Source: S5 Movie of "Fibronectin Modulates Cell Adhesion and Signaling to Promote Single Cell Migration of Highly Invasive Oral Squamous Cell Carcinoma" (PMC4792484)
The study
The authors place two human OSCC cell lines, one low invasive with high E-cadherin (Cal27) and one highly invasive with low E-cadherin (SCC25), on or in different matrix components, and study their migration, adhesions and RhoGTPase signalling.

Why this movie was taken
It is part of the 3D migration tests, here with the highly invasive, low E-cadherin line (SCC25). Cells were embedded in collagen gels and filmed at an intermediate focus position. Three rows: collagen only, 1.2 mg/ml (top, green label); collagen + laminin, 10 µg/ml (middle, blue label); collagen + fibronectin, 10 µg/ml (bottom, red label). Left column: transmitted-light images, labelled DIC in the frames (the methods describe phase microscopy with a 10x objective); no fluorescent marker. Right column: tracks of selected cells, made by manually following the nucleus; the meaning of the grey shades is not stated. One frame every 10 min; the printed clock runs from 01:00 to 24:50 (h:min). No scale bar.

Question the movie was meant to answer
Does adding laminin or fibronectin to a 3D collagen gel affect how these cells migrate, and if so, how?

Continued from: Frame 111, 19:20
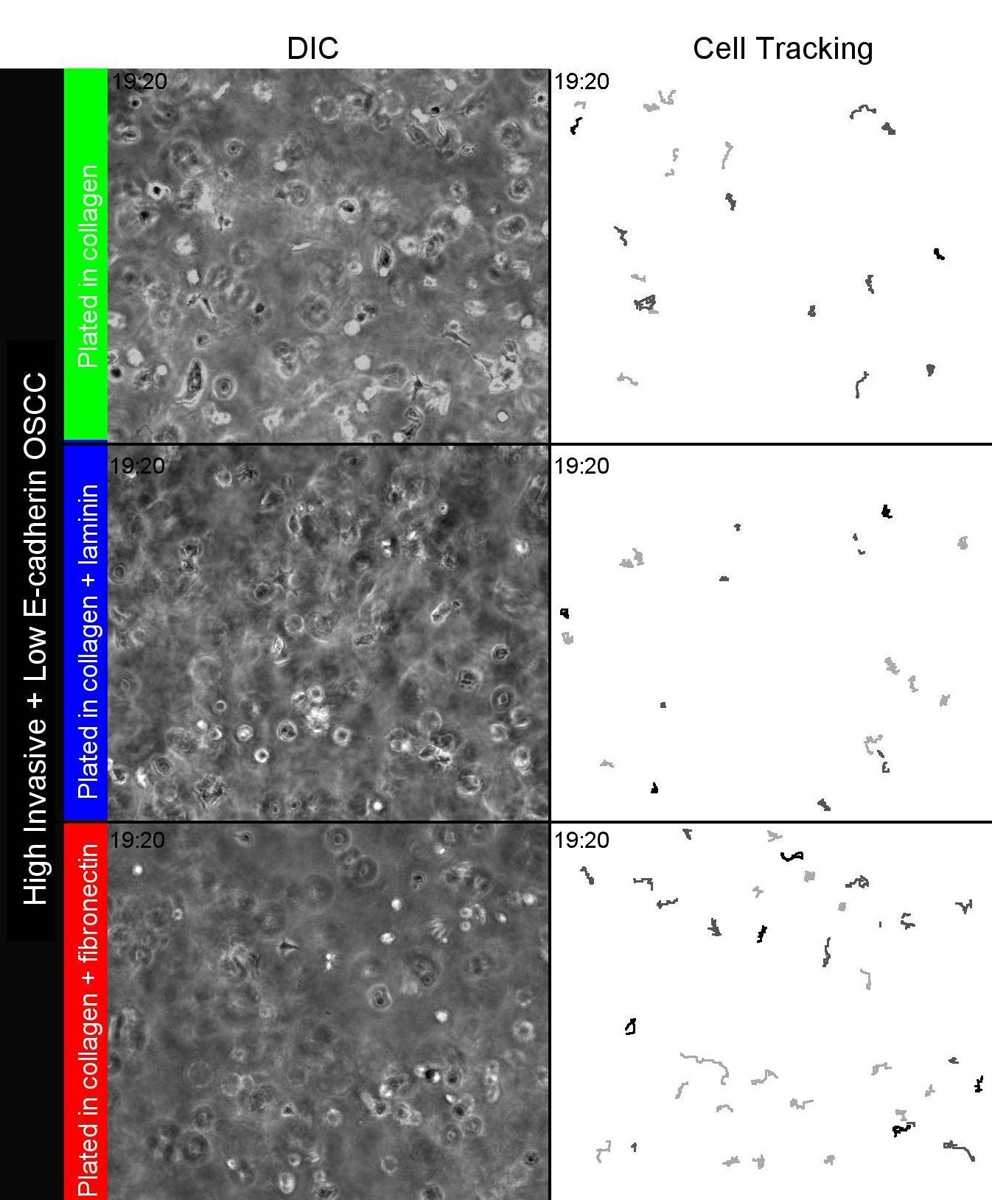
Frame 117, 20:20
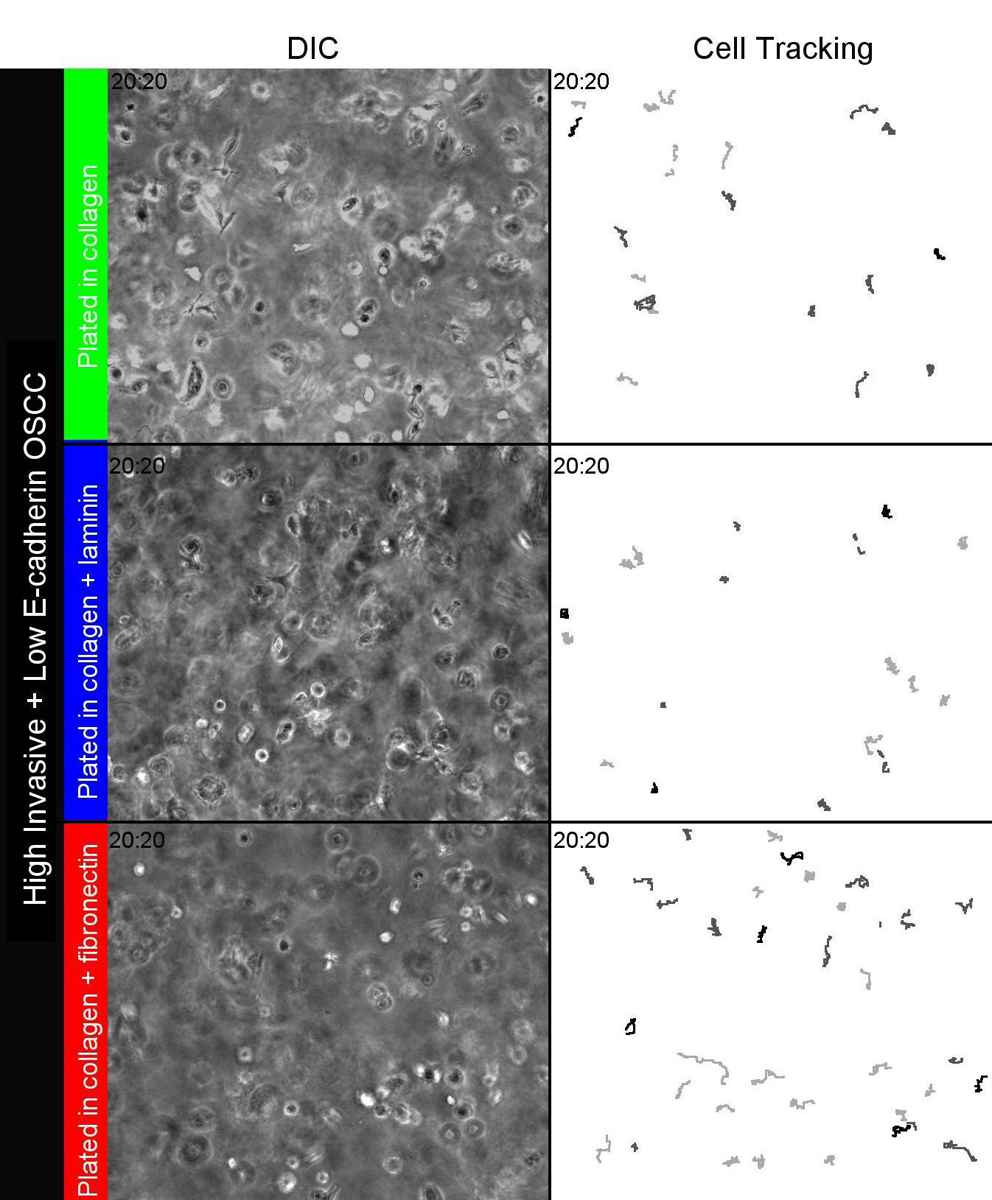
SCC25 arms have very different lifetimes, and neither short nor long ones yet gain much ground. In collagen alone, the arm that reached toward the neighbouring group shortens by 19:40 and its owner is ragged and short-armed by 19:50, so the near contact did not become migration; the neighbour pulls back too. Their tip adhesions probably failed to hold against actomyosin tension. On the left, one daughter re-extends arms from about 19:50, and slender, pointed profiles become distinct at the upper left by 20:00. These are probably cells elongating along fibres, though some may have entered focus.

In laminin, by contrast, the star-shaped cell keeps long arms, now for about four hours, with its nucleus almost still. So protrusions can be stable, and stability alone does not move a cell. The elongated cell right of centre becomes shorter and ragged. A bright, rounded cell at the far right narrows by 19:50, which could be spreading, division or a depth change. In fibronectin, a dark, pointed cell left of centre becomes compact.

Across all three gels, most tracked nuclei add only tiny steps. One long-armed laminin cell does not show that laminin stabilises protrusions.

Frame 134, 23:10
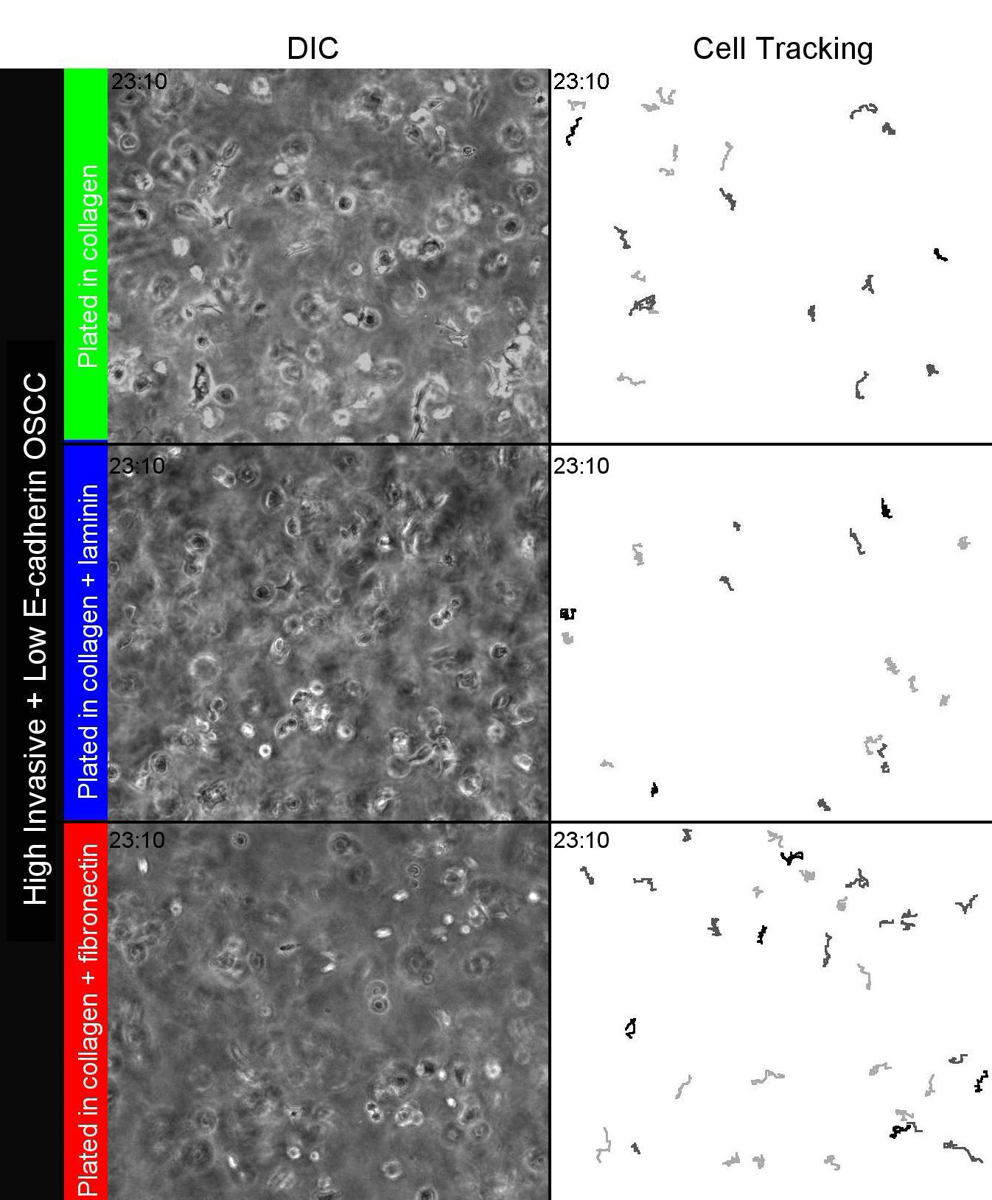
SCC25 cells keep dividing and gain little ground. In fibronectin, one tracked cell in the lower half splits at about 20:40 and the cell with the longest path at about 21:10 to 21:40; both tracks stop then, so that path, about three cell diameters from its start, was ended by mitosis. Two other fibronectin tracks vanish as their cells fade or leave focus. One recently added nucleus steps more than half a diameter sideways.

In collagen alone, a long, forked profile near the lower right forms from about 20:40 to 21:20 and lasts to 23:10. It is the spiky tracked cell joined end to end with a neighbour below it; their bodies were separate at 20:20. They probably follow the same fibres or hold each other, and the track only adds a small hook. One daughter on the left moves away from its sister by about a cell diameter, the clearest step in that gel.

In laminin, the star-shaped cell keeps arms throughout, close to seven hours in all, and only now does its nucleus shift by about half a diameter. The tracks of the two upper-right daughters lengthen until they touch, which joins the lines but not the cells. Two laminin tracks end. Long processes appear among the lower-right cells. No added ligand clearly confers persistent migration.

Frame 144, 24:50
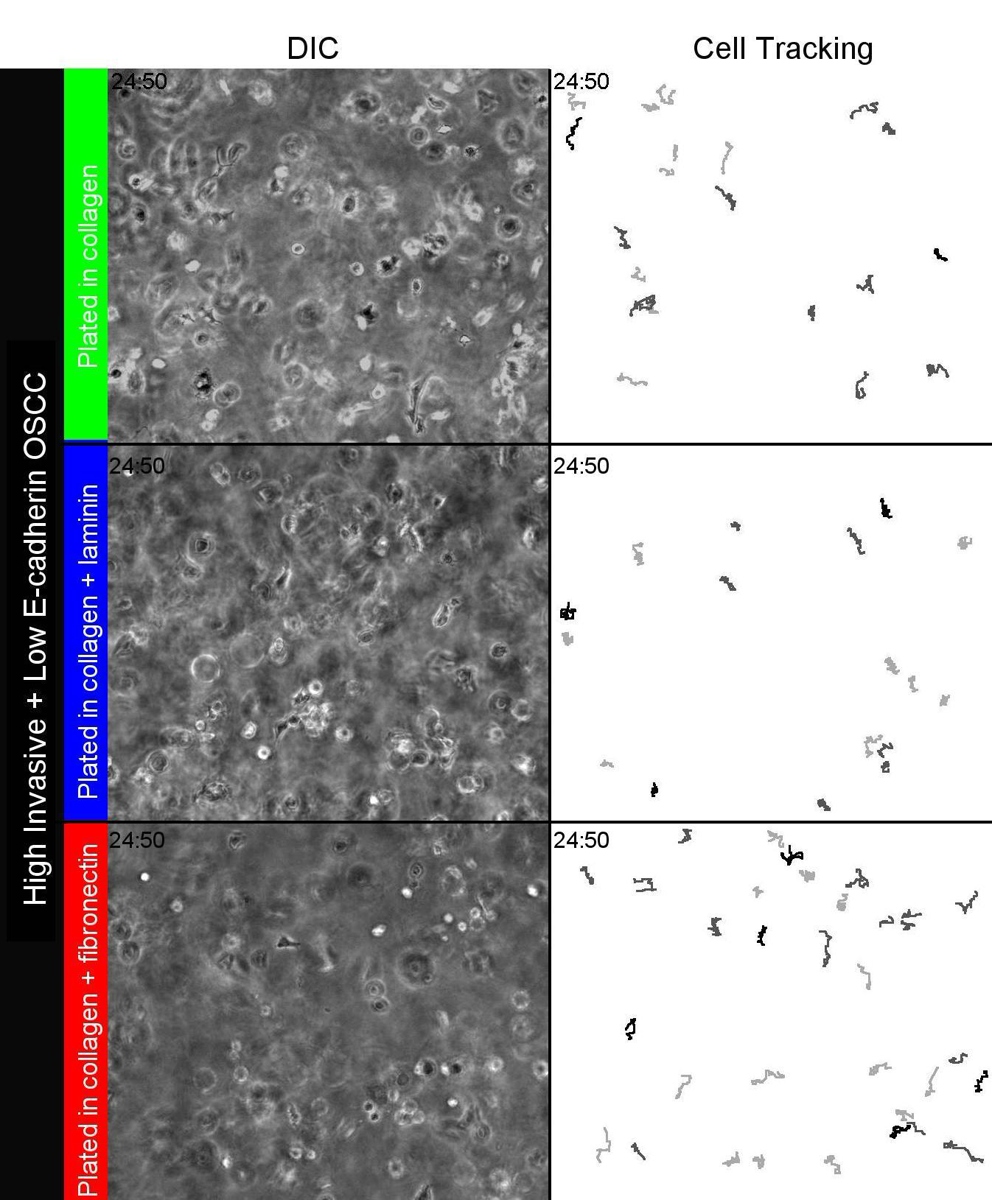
SCC25 cells end the movie still probing far more than they travel, though a few nuclei take late steps. In collagen alone, the lower-right nucleus near the spiky group moves sideways by more than half a cell diameter, while the end-to-end pair is now straighter and narrower and its track only curls. Right of centre, a rounded cell becomes dark and spiky from about 24:00 without moving its nucleus. Near the lower left, the large elongated cell collapses between 23:30 and 23:40 into a ragged, granular clump and does not recover by 24:50; so abrupt a change suggests cell death more than ordinary retraction.

In laminin, the star-shaped cell finally loses its long arms and narrows after about 23:50, and the lower-right processes shorten. Nuclei in all three gels make similarly short steps; one fibronectin nucleus doubles back.

Among nuclei followed from start to end, the typical net displacement is about one cell diameter in collagen alone (12 cells), slightly less in fibronectin (30), and about 0.6 in laminin (15). Fibronectin therefore does not outrun collagen alone, and laminin nuclei travel least. With one field per gel and unequal numbers, the movie shows weakly persistent motility everywhere, no boost from fibronectin, and a possible restraint by laminin.

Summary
SCC25 cells in a 3D collagen network must protrude, grip fibres, probably through integrins, and contract to pull the nucleus through the pores. At 01:00 nearly all were round, apart from a few already armed cells, including one in collagen alone and one in laminin. Much of the movement before about 05:00 was the laminin and fibronectin gels shifting as a whole. From 09:40 a minority made real steps, and by 14:10 elongated or branched cells were present in all three gels, so polarisation needs no added ligand.

Cells also divided in every gel. In collagen alone an armed cell rounded up and split at about 08:10, and its daughters had new arms by 09:00; the star shapes seen there later were these two cells together. Other divisions followed in collagen (12:10, 13:50), laminin (15:50, about 17:00) and fibronectin (12:10, 14:40, 20:40, about 21:20). Protrusion mostly outran travel: by 24:50 most nuclei lay within one or two cell diameters of their start, often along looping paths.

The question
The movie answers this only partly. Among nuclei followed throughout, net displacement was typically about one cell diameter in collagen alone and in fibronectin, and about 0.6 in laminin. After 06:40, when drift had largely ended, laminin was still about a third lower than the other two. Fibronectin cells were not faster than those in collagen alone; their paths were at most slightly straighter. So this field shows no boost from fibronectin and a possible restraint by laminin. The low-invasive line in the same kinds of gel (S4 Movie) moved much less in all three and showed no such laminin deficit. The longest fibronectin path stopped because its cell divided, not because it slowed. One field per gel, hand-chosen cells, and lost movement in depth mean repeats are needed.

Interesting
1. Protrusion is uncoupled from nuclear movement. Many arms withdraw within an hour or two, but a laminin cell held several arms from about 16:20 to 23:10 while its nucleus barely moved until the end. In contrast, a fibronectin cell stepped by collapsing toward one end (14:30 to 15:10). Releasing one side may matter more than extending; that is a guess. Test: image adhesions, actin and nuclei together, and inhibit ROCK or Rac.

2. Daughters regain arms within about an hour of division, whereas freshly embedded cells stay round for many hours. Daughters may inherit active integrins, or space and aligned fibres made by the mother. I am moderately confident of the pattern, from a few divisions. Test: time first protrusion in both groups with a nuclear label, and block integrins or proteases at division.

3. Pairs of cells line up: two arms nearly meet tip to tip at 19:20 in collagen alone, and two cells stay joined end to end from about 21:20. Shared taut fibres could guide them, despite low E-cadherin. Confidence is low. Test: image collagen by reflection and cut the fibres between cells.

